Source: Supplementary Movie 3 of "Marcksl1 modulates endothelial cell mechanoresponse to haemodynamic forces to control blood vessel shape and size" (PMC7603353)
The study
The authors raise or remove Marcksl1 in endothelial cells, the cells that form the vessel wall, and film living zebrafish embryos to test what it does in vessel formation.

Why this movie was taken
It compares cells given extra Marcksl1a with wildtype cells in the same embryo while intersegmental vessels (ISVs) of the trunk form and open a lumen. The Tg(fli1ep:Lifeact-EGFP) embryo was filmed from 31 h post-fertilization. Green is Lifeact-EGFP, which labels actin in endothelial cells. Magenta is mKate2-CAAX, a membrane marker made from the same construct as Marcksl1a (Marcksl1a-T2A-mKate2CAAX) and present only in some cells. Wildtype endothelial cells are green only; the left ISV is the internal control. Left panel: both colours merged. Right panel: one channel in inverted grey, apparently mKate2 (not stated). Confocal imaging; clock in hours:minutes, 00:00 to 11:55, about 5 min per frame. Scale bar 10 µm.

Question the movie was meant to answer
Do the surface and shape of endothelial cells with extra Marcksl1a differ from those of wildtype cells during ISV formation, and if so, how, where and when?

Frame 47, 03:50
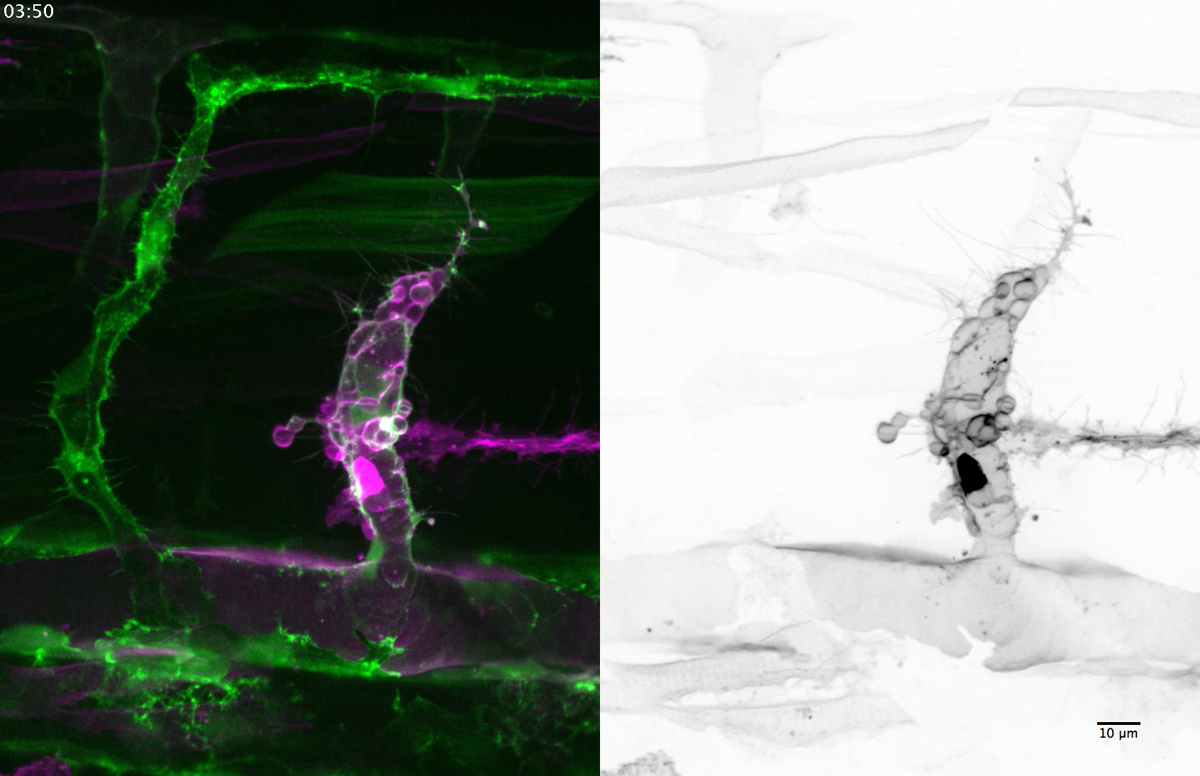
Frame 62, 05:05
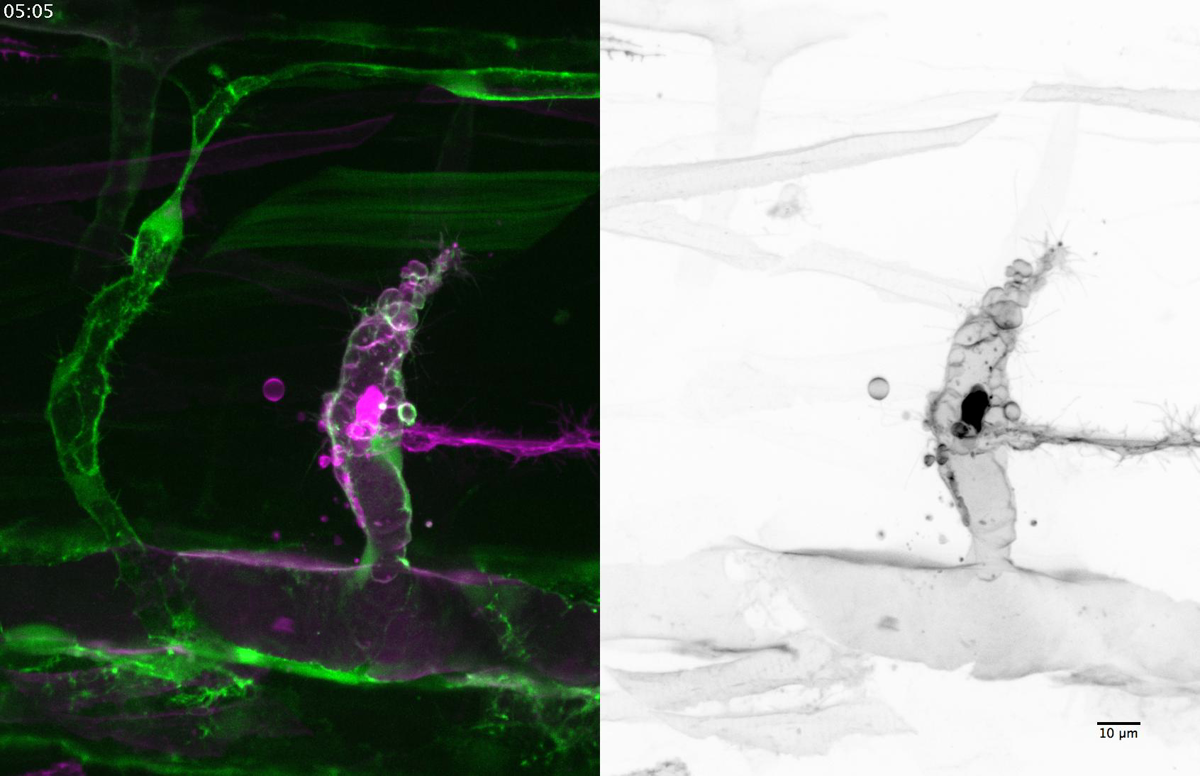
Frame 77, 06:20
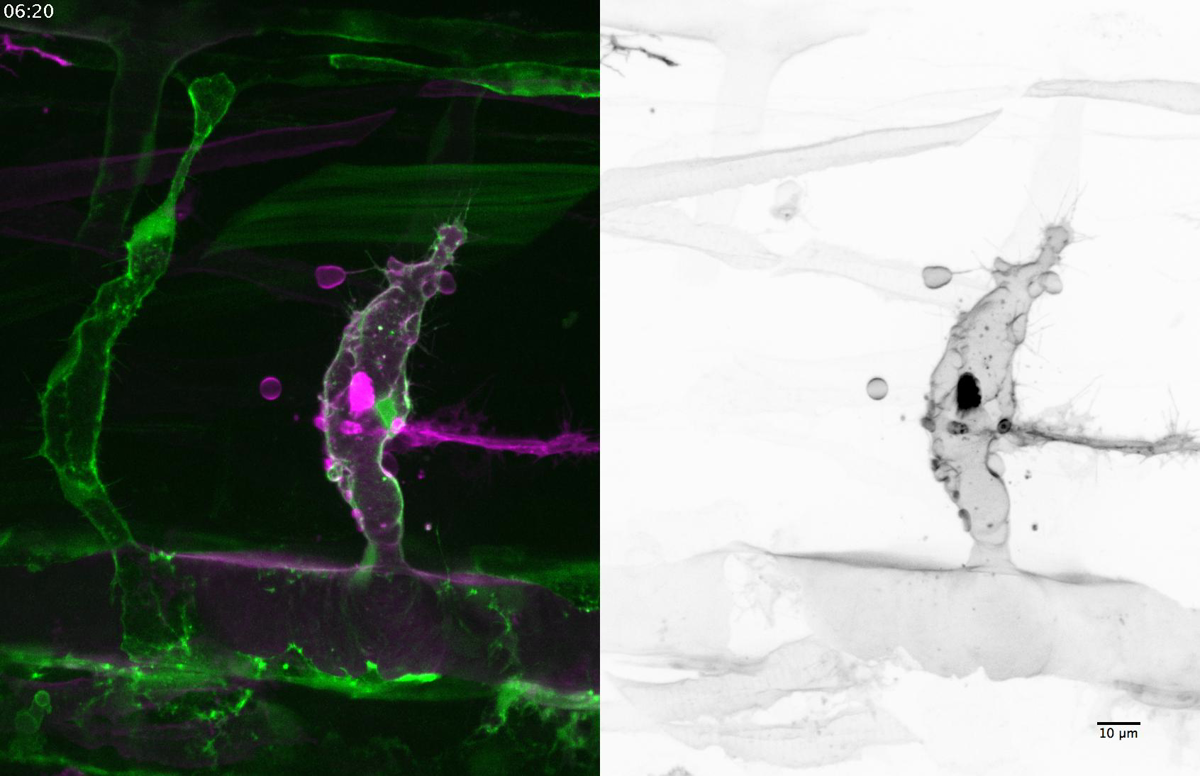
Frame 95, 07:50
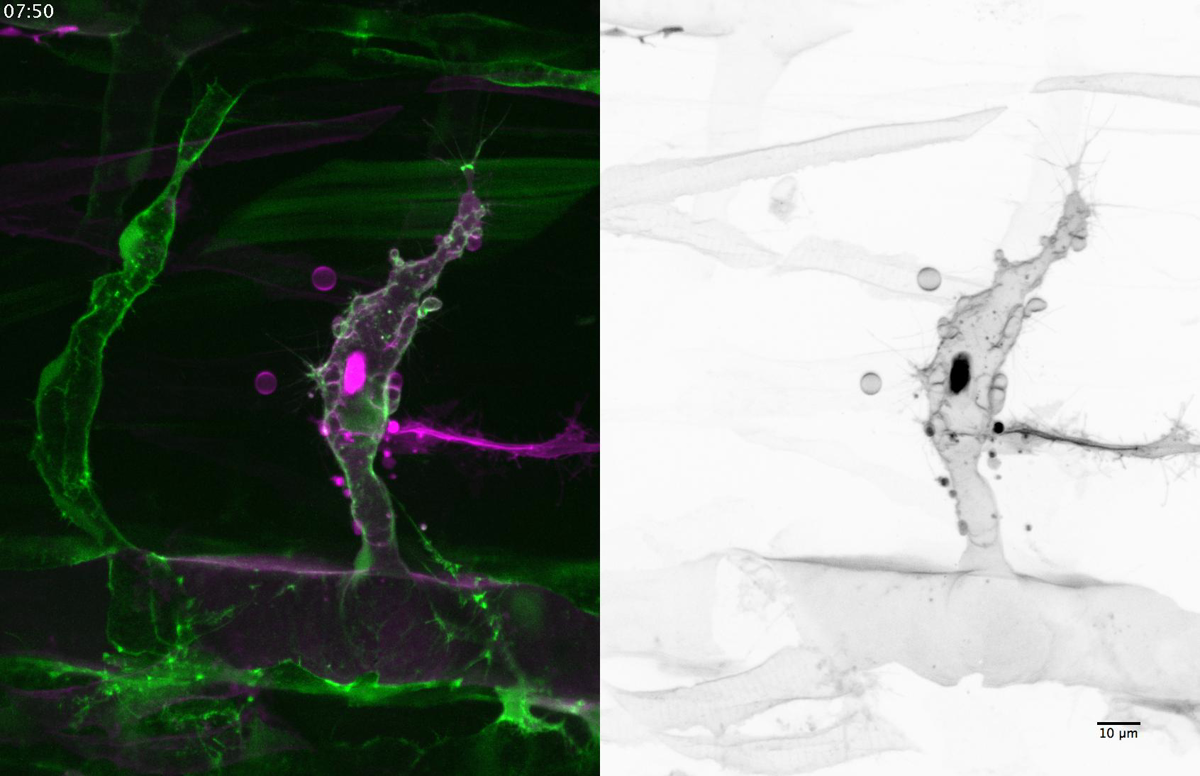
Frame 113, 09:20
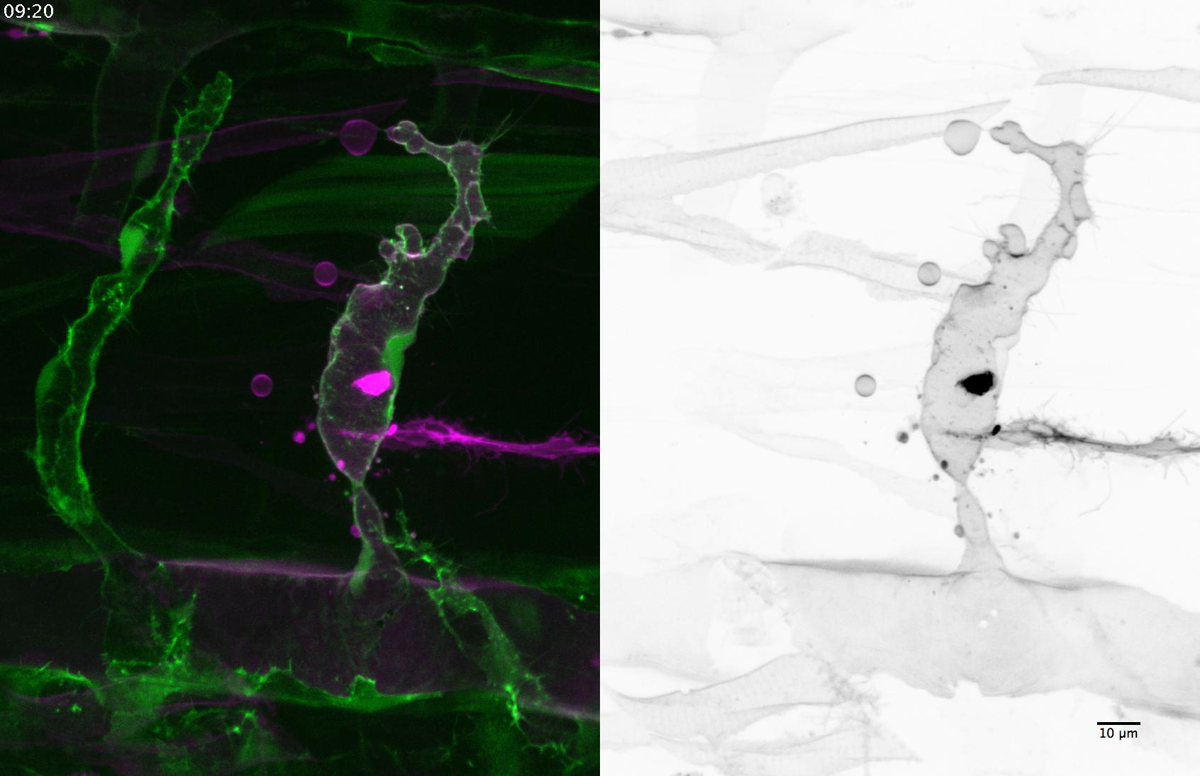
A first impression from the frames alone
Endothelial membrane escapes on tethers and persists as free-looking spheres for hours. A Lifeact-poor, mKate2-lined bulb moves about 10 µm out on a neck (03:45-03:50). The neck becomes a thread by 04:00 and is not visible by 04:30, yet the sphere stays round until 09:30. A second bulb repeats the sequence from 05:35, with its tether lost by 06:50. Ordinary blebs regain cortex and retract; these appear to leave the cell without doing so. Inference: when membrane-cortex attachment fails under lumen pressure, the endothelium can shed large vesicles into the tissue. Unresolved tethers, or origin from the bright lodged cell, remain possible.

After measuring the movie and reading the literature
Vessel bubbles: one bursts, one regains actin
Two 6 µm membrane bubbles pushed out on threads by one Marcksl1a-overexpressing zebrafish vessel sat round and almost actin-free for hours after their threads faded from view; one later burst, while the other filled with actin from the vessel side after about 3.5 h, so at most one of the two was permanently shed.

The tests that would prove release (bleaching recovery, a cytosolic dye, single planes, a marker-only vessel) cannot be run on this file. What follows rests on two spheres from one vessel with excess Marcksl1a.

The first leaves the left flank at 03:45 on a neck that carries Lifeact, so it comes from the wall, before the bright lodged cell moves from the ISV base. The neck thins to a bent thread. At 04:30-04:35 the sphere holds a short tail with a free end, and the vessel-side stump has withdrawn. This looks like a break. The sphere then stays about 5.6 µm wide with almost no Lifeact. No mKate2 thread stands above chance, but a weak Lifeact signal faces the vessel at 3-4 times noise and faint filaments point at the sphere, so a hidden link is not excluded. Between 09:45 and 09:50 it collapses and fragments. A motile green cell passes then, without sampled contact.

The second leaves the dorsal shoulder at 05:35; its thread fades at about 06:45-06:55. The reader took it as a repeat of release. That fails when the movie is followed to the end. At 10:15-10:20 a filament from the vessel meets the sphere, and Lifeact appears there and spreads around the rim. Total Lifeact rises about twentyfold in an hour with mKate2 nearly unchanged. I infer entry through an open connection: redistribution inside the sphere cannot supply the rise, and wrapping by vessel membrane should add mKate2. The sphere buds and later shrinks, though neither area nor mKate2 fell during the measured rise, unlike the paper's retracting blebs. A surviving unseen thread is the simpler account; re-fusion is the more novel one.

Elsewhere threads seem to persist. Two of three other Marcksl1 movies viewed have a remote bulb: Movie 4's stays on a visible thread and Movie 2's bears filopodia. None of the three shows release, bursting or late actin return, though they are short. The control panel and the wildtype vessel show no bulbs.

The paper reports persistent blebs, protrusions into tissue, and actin return before retraction, but its Fig. 5c shows this movie only to 01:40. I found no mention of a lost link, bursting or return after hours. Shed blebs are known in other cells (search openings only).

Verdict: outward escape on threads and hours of persistence are seen in 2 of 2; release is likely in 1 and unlikely in the other. Pressure and cortex failure as causes are untested here.

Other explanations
(1) Sphere 1 stayed on an unseen thread (about 35%): for, sphere 2 shows that an invisible link does not mean no link, Movie 4's bulb keeps a thin thread, and there is weak vessel-facing Lifeact; against, the free tail and no recovery. 
(2) Origin from the bright lodged cell (under 5% for both): against, sphere 1 starts at frame 46 from a Lifeact-positive neck of the wall while that cell is still at the ISV base; sphere 2 arises at the dorsal shoulder. Debris near the ISV base at frames 47-50 appears as the lodged cell moves and may be a different thing. 
(3) Sphere 2 was cut off and re-fused (about 20%): for, the gap and contact timing; against, a surviving thread is simpler. 
(4) An endothelial process wraps sphere 2 (about 5%): against, mKate2 total does not rise, and the sphere buds; not excluded at this resolution. 
(5) A motile green cell burst sphere 1 (about 10%): present at frames 117-120, roughly 30 µm away by eye at frame 119, no sampled contact. 
(6) Phototoxicity or membrane-marker overload: untested, no mKate2-CAAX-only control.

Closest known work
Nearest opened: PMC7603353 (source paper): persistent and threaded basal blebs, and actin return then retraction, within minutes. Left as new: loss of the visible link, hours without detectable actin, collapse in 1 of 2, late actin return in 1 of 2. 
PMC10110397 (opened by keyword): kugeln, transient spherical abluminal protrusions, only on cerebral vessels, not flow-driven, no cytoplasm; here a trunk vessel with Marcksl1a excess. It cites Kugler 2019, PMC6680135, not opened. 
Search openings only, not opened: PMC11906356 (blebbisomes, released vesicles up to 20 µm, actively blebbing; sphere 1 is inert); PMC4484459 (large oncosomes, 1-10 µm, shed from tumour blebs); PMC9023195 (migrasomes, vesicles on retraction fibres that can rupture; here a pre-formed bleb is drawn out); PMC10023159 (exophers, giant neuronal vesicles engulfed by neighbours). 
None of the returned openings describes an endothelial bleb cut off, bursting, or regaining actin after hours; the search was limited.

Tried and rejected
First S2 tracking locked onto the vessel; redone from a corrected seed. S2 values after frame 136 in a check sit on another structure and are dropped. mKate2 decay as a test of isolation: sphere 1 fell from 50 to 39 while the vessel median fell from 75 to 42; vessel thinning and expression change leave this undecided. Fixed-circle mKate2 total across sphere 1's collapse includes neighbouring debris, so membrane loss was not quantified. Frame differences, computed for all frames, gave no near-identical pair. My first draft said no thread signal remained beside sphere 1; the Lifeact peaks of a check contradict that, so its probability of release was lowered from 75% to 60%.

